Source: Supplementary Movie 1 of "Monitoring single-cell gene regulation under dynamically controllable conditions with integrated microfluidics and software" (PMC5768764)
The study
The authors build a two-input microfluidic chip (dual-input Mother Machine, DIMM) and tracking software (MoMA) to follow growth and gene expression in single bacteria while the medium is changed. They apply it to the E. coli lac operon.

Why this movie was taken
It shows the switching experiment. E. coli strain ASC662 (MG1655 with a lacZ-gfp translational fusion at the native lac locus) grows at 37 °C in single file in narrow dead-end growth-channels, about 0.8 µm wide and 25 µm long, which open into a main flow channel. The medium alternates every 4 h between M9+0.2% glucose and M9+0.2% lactose, starting with glucose. The coloured bar at the top names the current medium; the clock at top right gives the time. One field with many parallel vertical growth-channels is shown as a composite of phase contrast (grey) and GFP (green, reports LacZ-GFP), mildly saturated for display. One frame every 3 min, 480 frames, about 24 h. Vertical scale bar 5 µm.

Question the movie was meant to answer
How do growth and LacZ-GFP signal in individual cells behave over time as the carbon source is changed, and how similar are different cells?

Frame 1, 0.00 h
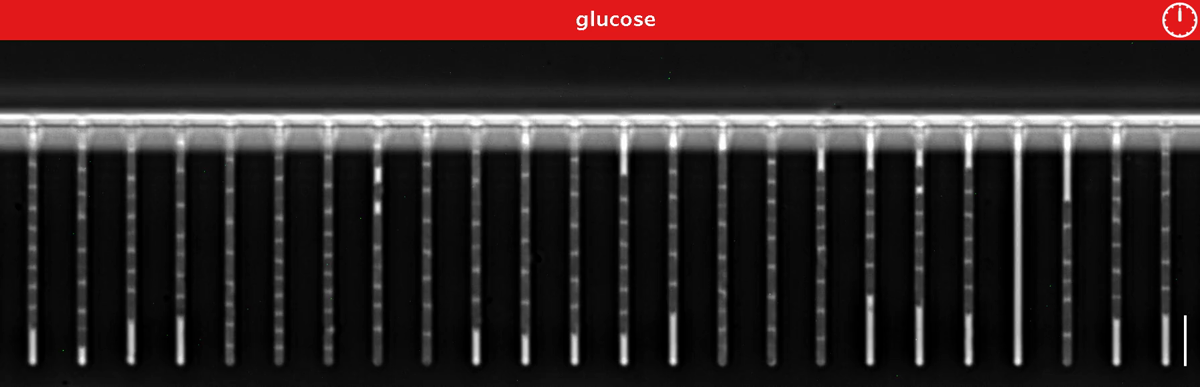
Each narrow channel holds one small E. coli lineage. Cells grow end to end, daughters push their neighbours toward the open mouth, and flow carries away those that emerge, while medium diffuses inward to feed the rest. In phase contrast the cells are the dark rods, the pale bands between them mark cell-cell junctions and probably some forming septa, and longer bright stretches are channel without cells. Several channels have vacant closed ends or gaps, and one looks empty, so loading is still uneven.

The circuit under test is the lac operon. From other work, LacI represses it when no inducer is present, and glucose uptake reinforces this by lowering cAMP-CRP activation and blocking lactose entry through LacY (inducer exclusion). Lactose induces only after a little LacY imports it and a little LacZ converts it to allolactose, so a cell's few leftover proteins may decide how soon it responds. LacZ-GFP reports operon output, and because the fusion is stable, signal should fade mainly by dilution through growth.

Now, in glucose, no cell shows visible LacZ-GFP, as expected for a repressed operon, although a few molecules per cell would escape detection here. The tightly packed files fit a growing population, but one frame cannot show growth rate. The coming switch to lactose will test whether cells induce together or individually.

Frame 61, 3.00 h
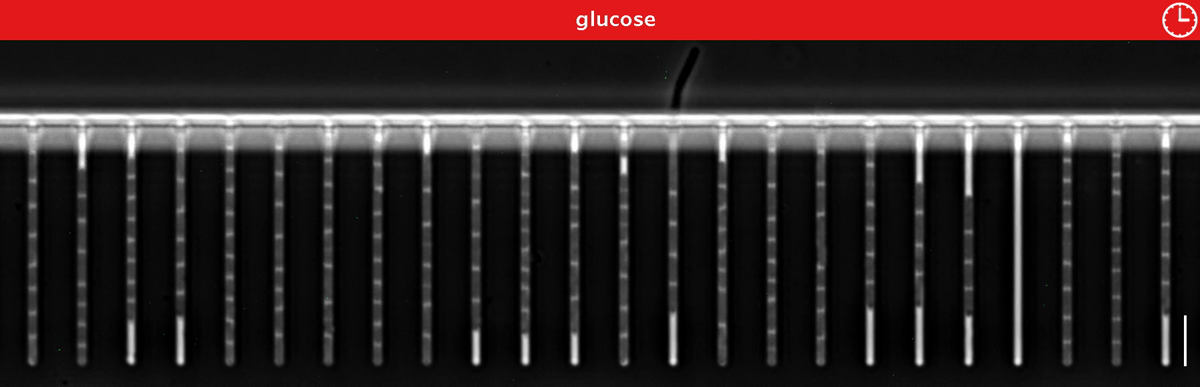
The lineages grow and divide steadily on glucose while the lac operon stays visibly silent: no cell in any channel shows LacZ-GFP after 3 h. In one channel near the empty one, the outer cells had gone by 1 h. The remaining file then lengthened by about 70% in the next hour without losing cells, and reached the mouth again by about 2.5 h. That implies doubling in a little over an hour, though it is only one coarse estimate.

Such outer gaps open and refill repeatedly, and an elongated cell now projects from one mouth into the flow. They therefore reflect ongoing expulsion of cells, not only the uneven loading I suggested earlier. Some closed-end gaps filled as cells moved or grew inward; others barely changed, perhaps because trapped fluid or friction favours outward growth. The empty channel was not recolonised.

Each doubling probably also dilutes any leftover LacY and LacZ, so cells may meet lactose with few, unequal molecules.

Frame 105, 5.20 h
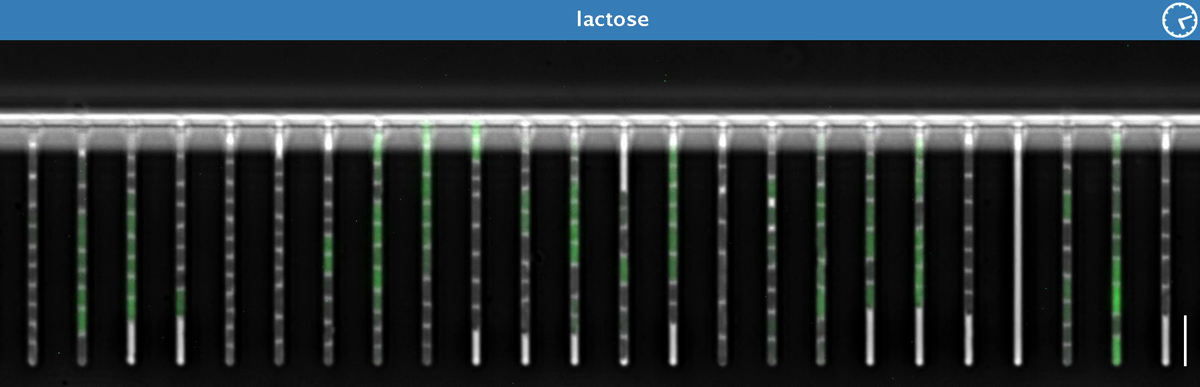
Lactose has exposed large differences between genetically identical cells. Growth first stops in every lineage within minutes of the 4 h switch, and files that lengthened on glucose barely move from 4.10 to 4.45 h. None shows LacZ-GFP 27 min after the switch; the first cells turn faintly positive from about 4.6 h, in roughly ten lineages by 4.75 h. By 5.20 h about three quarters of occupied channels contain expressing cells, often beside dark ones.

Growth then follows induction. One file turns LacZ-GFP-positive and advances toward the mouth, while a dark neighbour's junctions stay put to 5.20 h. With glucose gone, uninduced cells probably lack usable carbon. Once a few LacY and LacZ molecules make enough allolactose to release LacI, new permease speeds uptake and growth can resume. GFP maturation adds some delay.

Slow lactose delivery is an unlikely cause, because bright cells occur both at mouths and at closed ends. In other work with this strain, long lags belong to cells with no lac protein at the switch (PMC7738171). Contiguous bright cells are probably close relatives sharing inherited proteins, though leftover molecules are not visible here. Dark cells may be late or failing to adapt.

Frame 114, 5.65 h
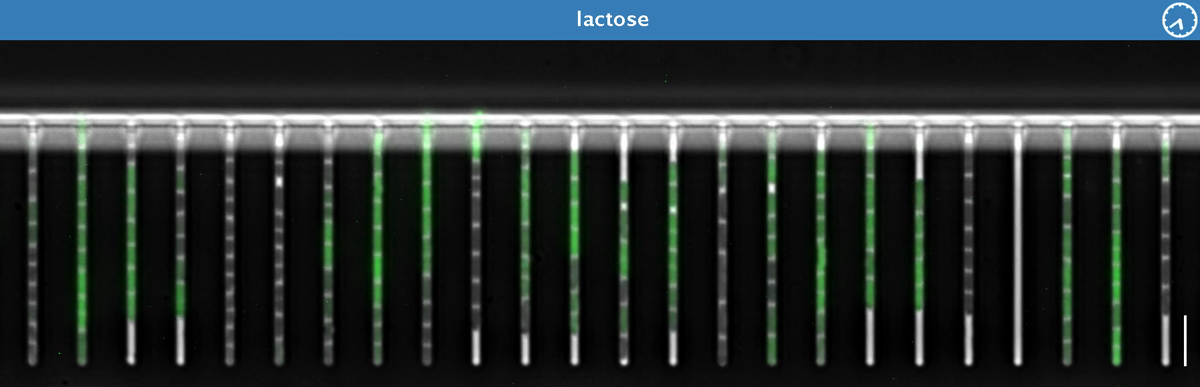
Induction is spreading by individual cells switching, while already induced cells accumulate more LacZ-GFP and resume growth. The brightest files have brightened further, and once-dark segments between positive cells have filled in. Faint signal now appears in some late lineages, such as outer cells of the last channel, but at least two occupied channels remain visibly dark, 1.65 h after the switch.

Growth still tracks induction. In one channel a bright mouth cell pushes out into the flow, while the dark cells behind it keep essentially the same junction positions for 27 min. Two other induced files lose outer cells to the flow. In other work, lactose-fed cells can leak glucose or galactose; if they do here, it is too little to restart these dark neighbours visibly.

Sharp bright-dark borders fit a self-reinforcing switch, in which new LacY imports more lactose. Intermediate cells are probably later starters rather than stable half-induced ones, since many are still brightening. The dark cells look arrested, but nothing here shows they are dead.

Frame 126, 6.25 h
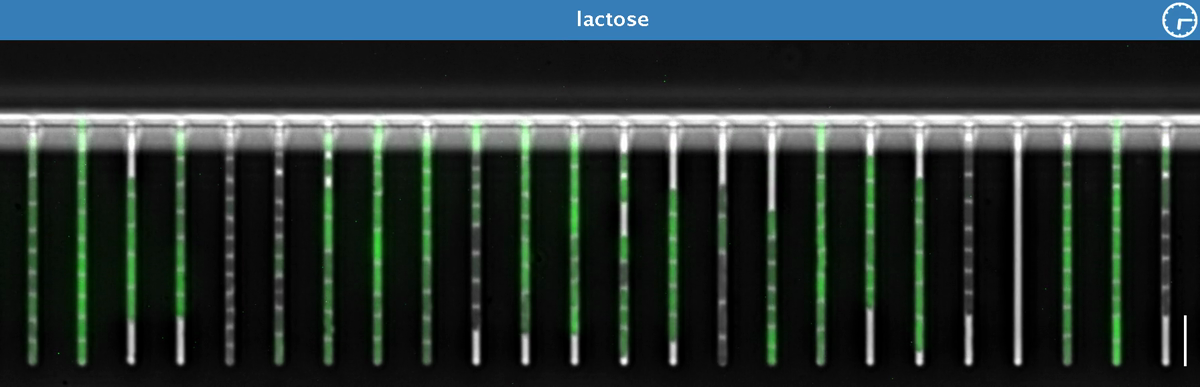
More late cells are committing to lactose, which supports reading the intermediate cells as late starters. The first lineage, mostly dark at 5.65 h, now shows LacZ-GFP along its whole length. Its cell-cell junctions have moved further apart, so its cells are elongating again as the operon turns on. In the fourth lineage, the dark cells between expressing ones brighten over the same interval. Their own first induction events probably explain this, followed by LacY feedback and GFP maturation.

The arrested state can still outlast 2 h: two occupied channels remain visibly dark at 2.25 h with almost unmoved junctions, and others keep dark inner segments.

In one mostly dark channel, outer cells become LacZ-GFP-positive by about 6.05 h, extend into the flow and are gone by 6.25 h, leaving mainly dark relatives behind. Growing responders near a mouth are thus lost while non-growers deeper inside are retained, so the final bright fraction alone would undercount the cells that induced.

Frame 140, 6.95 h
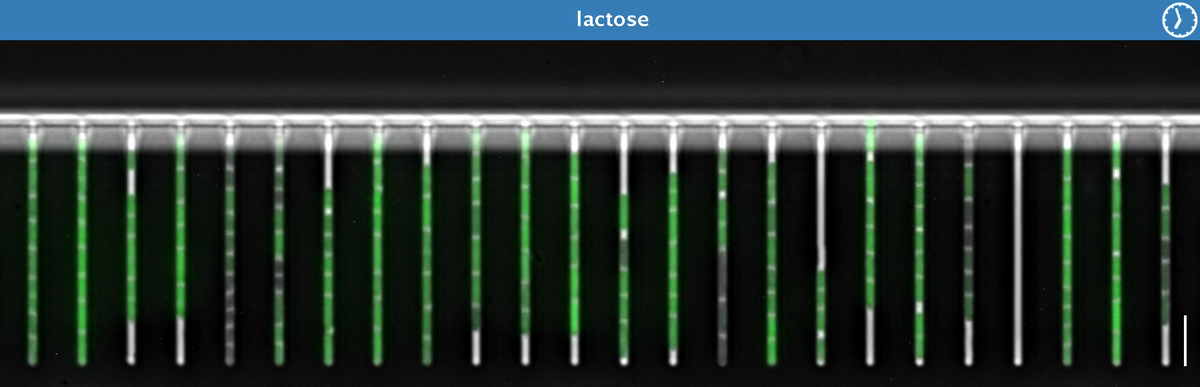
Late induction is now rescuing much of the lagging group. In the tenth lineage, mostly dark at 6.25 h, cells from mouth to near the closed end gain LacZ-GFP within about 20 min, leaving only the innermost clearly dim. Because many cells rise together, their individual commitments were probably slightly earlier, with GFP maturation hiding the exact order. The sixth lineage fills in more patchily.

The last two silent lineages also start. In the fifth, one outer cell is faintly positive from about 6.3 h and the outer half by 6.95 h, while the inner half stays dark nearly 3 h after the switch. The twentieth begins at a similar time. Some lags therefore exceed two glucose doublings, even between close neighbours in one file.

Induced lineages grow on lactose: one fully induced file lengthens by about 30% in 0.7 h without visible loss, a doubling time near 1.8 h, which seems slower than the earlier glucose estimate. In the fifteenth lineage, outer cells brighten and extend to the mouth while inner relatives stay dark.

Another induced lineage abruptly loses about two-thirds of its file between 6.70 and 6.85 h, probably by washout.

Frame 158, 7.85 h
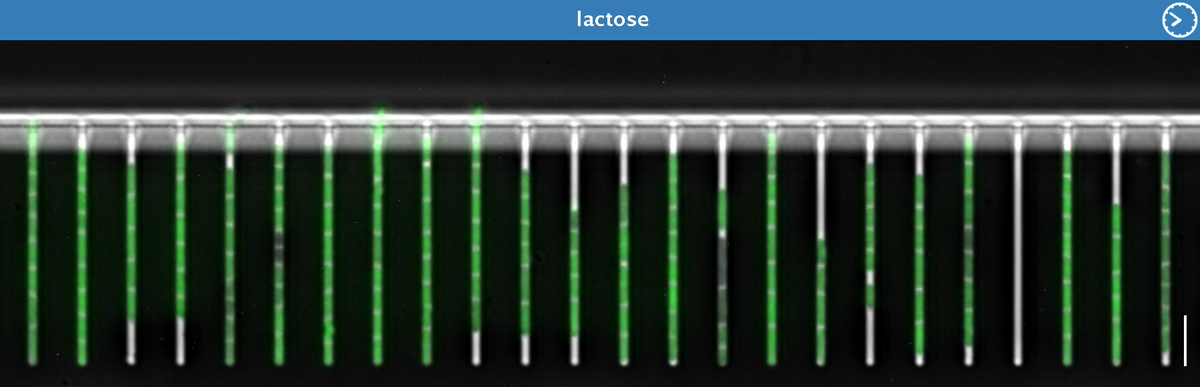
The slowest cells have now committed to lactose, so their roughly 3 h arrest was a reversible lag rather than death. In the fifth file, whose outer half was already positive, LacZ-GFP reaches the inner cells between about 7.2 and 7.7 h, and the outermost cell then extends into the flow. The twentieth lineage also fills in. By 7.85 h nearly all cells in every occupied channel are expressing.

Non-responders persist only as short dark segments. In the sixth lineage, probably two cells stay dark and keep their length, yet are carried steadily outward: growing induced relatives behind them push them along. Growth can therefore eject non-growers as well as leave them behind at the closed end. The fifteenth lineage keeps dark middle cells while its innermost cells turn faintly positive, so they are either very late or unable to respond.

Induced growth is steady: the seventh file lengthens about 7% every 9 min from 7.25 to 7.70 h, a doubling time near 1.5 h. Nearly all cells should thus enter glucose carrying abundant LacZ and, probably, LacY.

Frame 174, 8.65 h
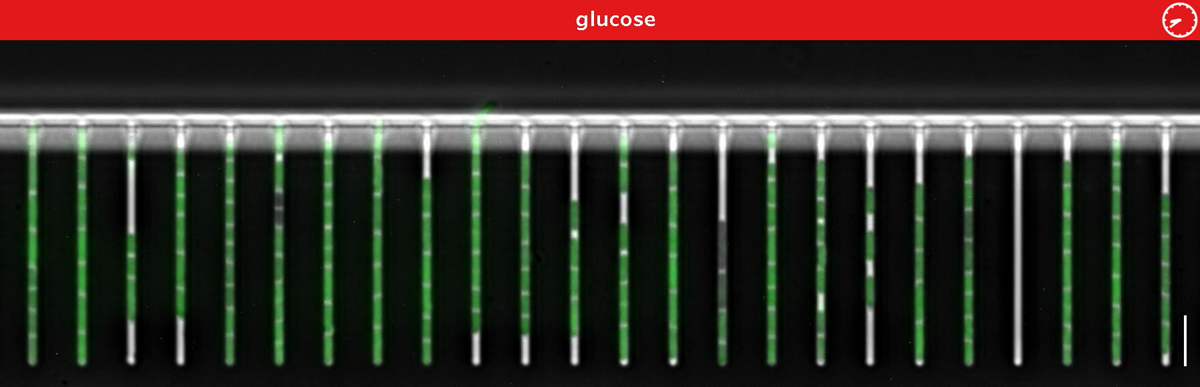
Return to glucose at 8.00 h brings no growth arrest, at most a slowing by about a quarter for some 20 min. The induced lineages keep elongating, unlike after the move to lactose. The second-to-last lineage lengthens by about 40% across the interval as an unbroken file, and others lose outer cells to the flow. In E. coli, glucose uptake and catabolism are largely ready in advance, so no slow, cell-by-cell induction is needed.

LacZ-GFP remains strong but is already about a fifth lower in the typical lineage 39 min after the switch. Growth over that time should dilute a stable protein by a similar amount. Catabolite repression and inducer exclusion have therefore probably shut off new synthesis quickly, although display saturation may hide some early change.

Dark cells stay dark, so no further late induction is visible. The sixth lineage's dark cells are still carried outward without clear elongation, and the fifteenth lineage, after losing its bright outer cells, lengthens only slightly. Their slow growth may therefore not be simple carbon starvation; slow recovery or damage could explain it.

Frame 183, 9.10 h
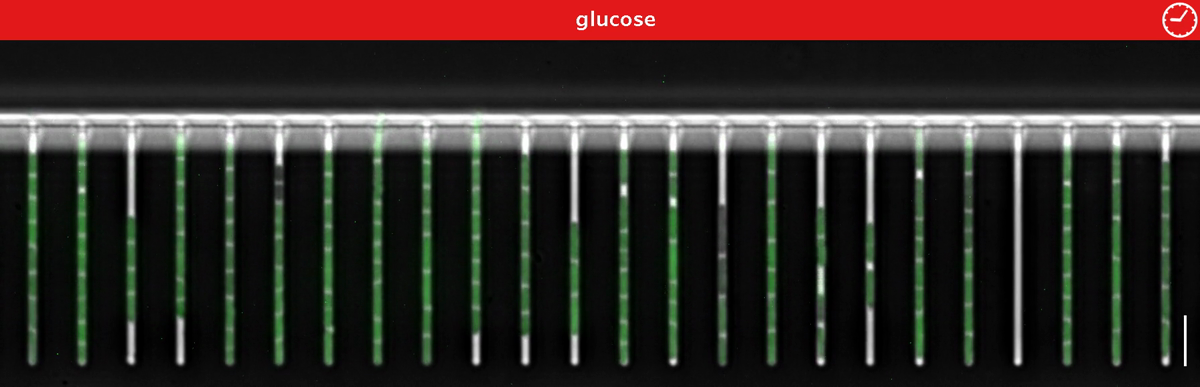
LacZ-GFP is now fading visibly in most induced lineages as growth dilutes it, 1.1 h after the return to glucose. No cell goes abruptly dark, which fits repression stopping synthesis of a stable protein better than active degradation. Two unbroken files, the third and the last, each lengthen by about 20% in 27 min, a doubling time near 1.7 h. At that rate dilution alone would remove roughly 40% of the signal since the switch, compatible with the modest dimming, though display saturation prevents a real measurement. Each division should likewise pass on the remaining LacZ, and probably LacY, as a memory of lactose.

The sixth lineage's dark cells keep their length while moving about 2 µm outward, and become outermost when their brighter neighbours are lost at about 9.1 h. An hour of glucose has not restarted them, strengthening the case for damage or dormancy. The fifteenth file does lengthen by about 12%, perhaps mainly through its weakly positive inner cells, so it is slow rather than arrested.

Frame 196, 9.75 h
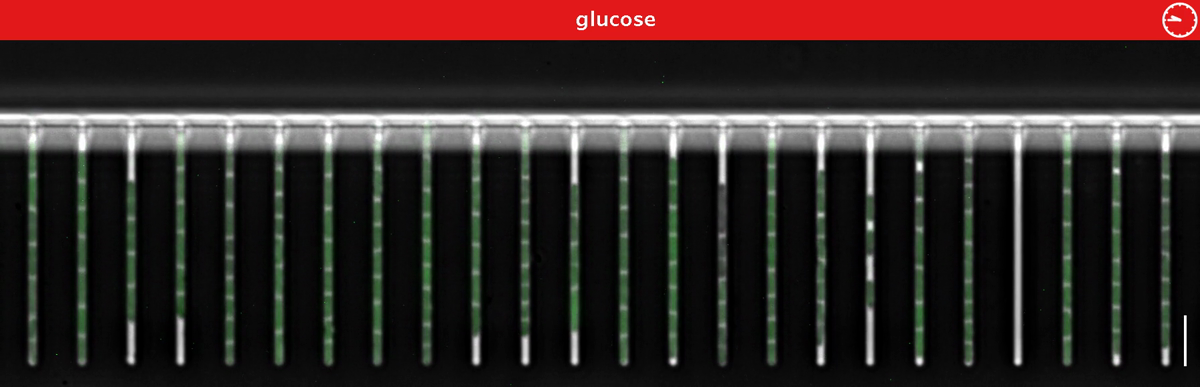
The lineages keep diluting their LacZ-GFP as they grow on glucose, and the signal is now clearly weaker in almost every channel. After losing outer cells near 9.2 h, the second and seventh files lengthen steadily back toward the mouth. Their doubling time is roughly 1.4 h, and that of the intact third file about 1.5 h. Growth at this pace would leave somewhat less than half of the protein present at the switch, while the signal has fallen to a little over a third. Dilution thus explains most of the fading; photobleaching, about 20% per cell cycle in earlier use of this setup (PMC7738171), could supply the rest. Late inducers such as the fifth and twentieth lineages look dimmer than most, probably because they had less time to accumulate LacZ, so cells may approach the next lactose phase with unequal memories.

In the fifteenth file, arrest now looks like a single-cell property. The outermost dark cell keeps its length while a weakly positive relative deeper inside elongates and gains a new junction near 9.4 h, pushing it outward. The sixth lineage's dark cells leave at the mouth by 9.75 h, having never visibly resumed growth, and LacZ-GFP-positive relatives now fill the channel.

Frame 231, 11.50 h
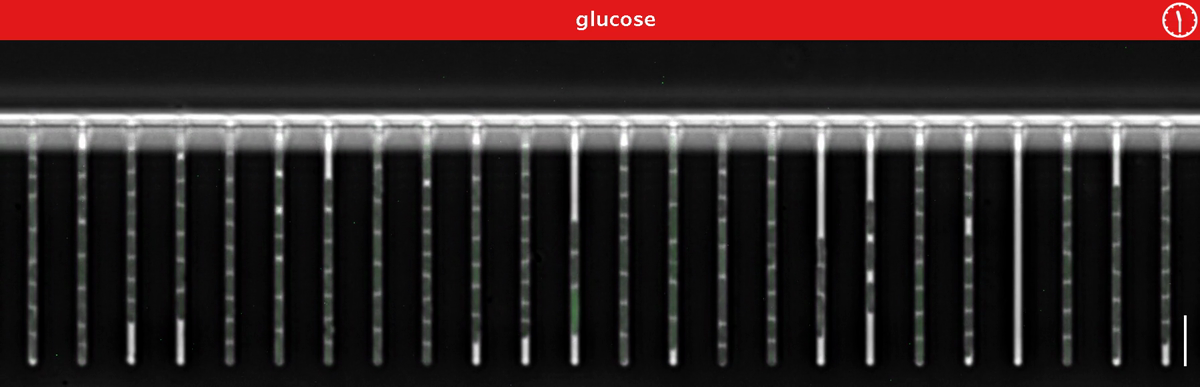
Growth has now diluted LacZ-GFP to a faint residue in almost every lineage, 3.5 h after the return to glucose. The seventeenth file provides a fresh growth estimate: after losing its outer cells by 10.35 h, the remaining cells lengthen by about 50% by 11.20 h, a doubling time near 1.4 h. At that pace, roughly a fifth of the protein should remain. The visible signal is lower, nearer a tenth, probably because photobleaching adds to dilution and the display cuts off the faintest light.

The exception supports dilution as the main process. In the twelfth channel, the innermost cell stays distinctly LacZ-GFP-positive and changes little in length or position, while outer relatives fade, advance and are partly washed out. It probably keeps its protein because it has almost stopped growing. It also dims, but slowly, so bleaching is only a minor part of fading elsewhere; continued synthesis in this one cell cannot be excluded.

The fifteenth lineage's outermost dark cell is still pushed to the mouth without lengthening, now by relatives that are clearly growing. Most cells will probably meet lactose again with modest, but not negligible, LacZ and LacY.

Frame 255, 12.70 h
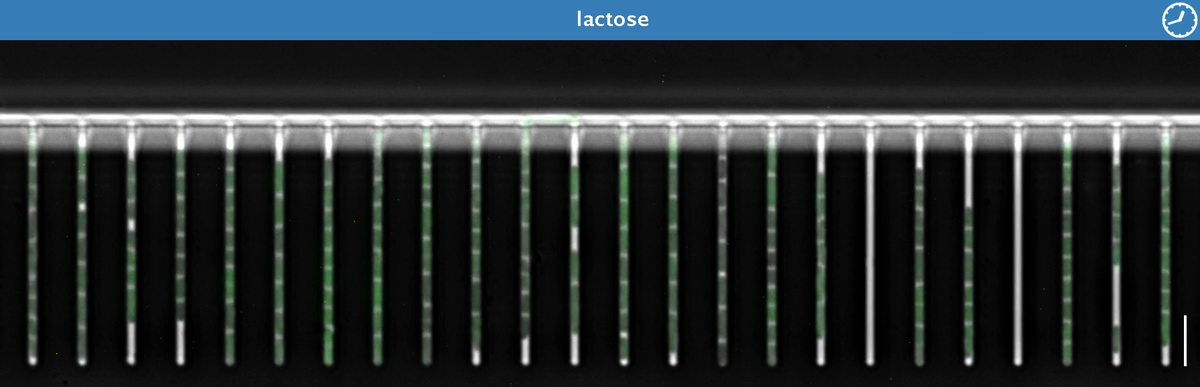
The lineages now induce the lac operon quickly and almost together, unlike on their first exposure. LacZ-GFP rises in many channels within 30 min of the 12 h switch and is clear in most by 42 min, when previously none had visibly responded by 27 min. Growth slows but does not stop: elongation falls to about half in most lineages for some 15 min and largely recovers by 12.3–12.4 h. The seventeenth file still lengthens by about 30% in the 0.6 h after 12.10 h, as in the 0.6 h before.

Probably each cell inherited enough LacY and LacZ to import lactose, make allolactose and feed itself almost at once. A little seems sufficient, since the late-inducing fifth and twentieth lineages also respond promptly. The fifteenth stays dimmest, perhaps because it inherited least, though its slow growth could also contribute.

The eighteenth lineage is gone by 12.50 h, its last cells leaving outward before responding visibly. The twelfth lineage's arrested inner cell is shifted slightly outward near 12.2 h, when its file rearranges, but stays intact with slowly fading LacZ-GFP. It shows no induction and stops standing out mainly because its relatives brighten.

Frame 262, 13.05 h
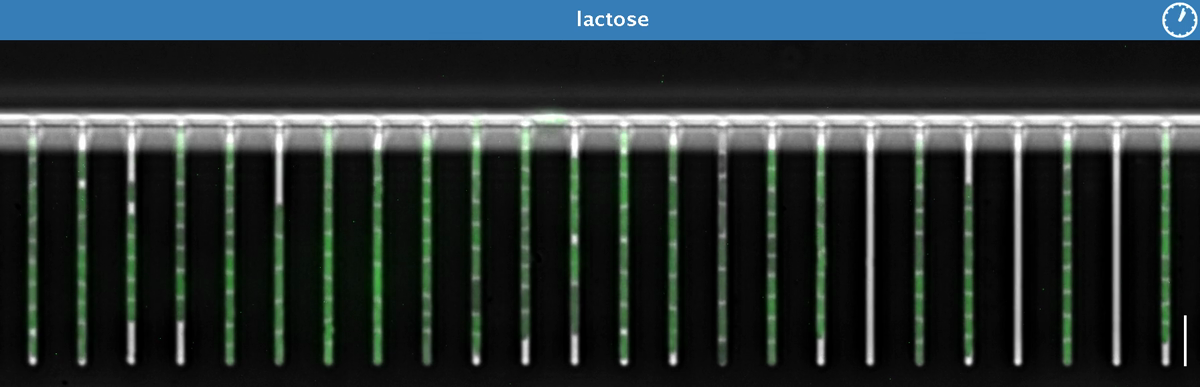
Most lineages are now strengthening their lac response together. LacZ-GFP rises along nearly every file, most strongly in the inner part of the eighth, as LacY-fed induction and GFP maturation continue. Growth accompanies it: the twentieth file lengthens by about 15% in 0.35 h, a doubling time near 1.7 h, and the seventeenth does much the same.

The response is not uniform, though. In the tenth lineage the file lengthens by only about 11%, roughly the slow pace it already had before the switch, while its outer and innermost cells brighten clearly. One inner cell between them is still dim at 13.05 h, yet it too lengthens slightly, so it is slow rather than arrested. It probably inherited too little LacY and LacZ to induce strongly at once, or grows poorly for another reason. The fifteenth lineage still lags most.

The second-to-last lineage breaks up and leaves its channel empty by 12.95 h. Its cells already carried LacZ-GFP, so failed induction is an unlikely cause; washout is more plausible. The sixth file also loses its outer cells, by 12.90 h.

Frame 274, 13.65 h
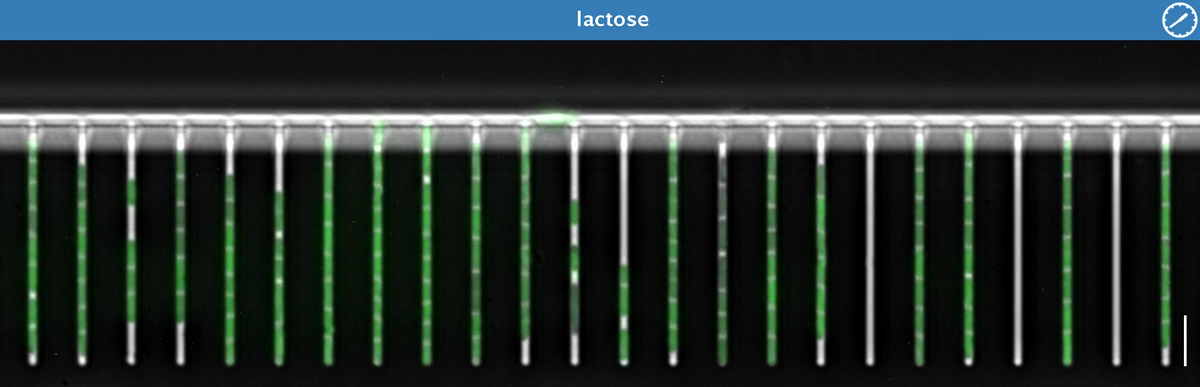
Most lineages are now settling into lactose growth while building up LacZ-GFP. The second and sixth files each lengthen by about 20% in 0.4 h before any further cell loss, a doubling time near 1.5 h, close to the pace on glucose. The ninth lineage's dim inner cells fill in, as expected once LacY feedback and GFP maturation catch up. At 1.65 h into the first lactose phase, some lineages were still dark and arrested, so the inherited advantage persists.

The remaining variation is mainly in signal strength. In the fifteenth lineage, the inner cells become somewhat more LacZ-GFP-positive while the outer ones stay very faint. The twelfth's inner segment, the same cell that stopped growing on glucose, neither lengthens nor brightens while its outer relatives induce strongly. Its residual LacZ-GFP shows that carrying lac protein is not enough when a cell is otherwise arrested.

The thirteenth lineage breaks apart from 13.45 h and loses most of its cells by 13.55 h. They were strongly expressing, so washout explains this better than failed adaptation. Such losses change which cells remain available to compare.

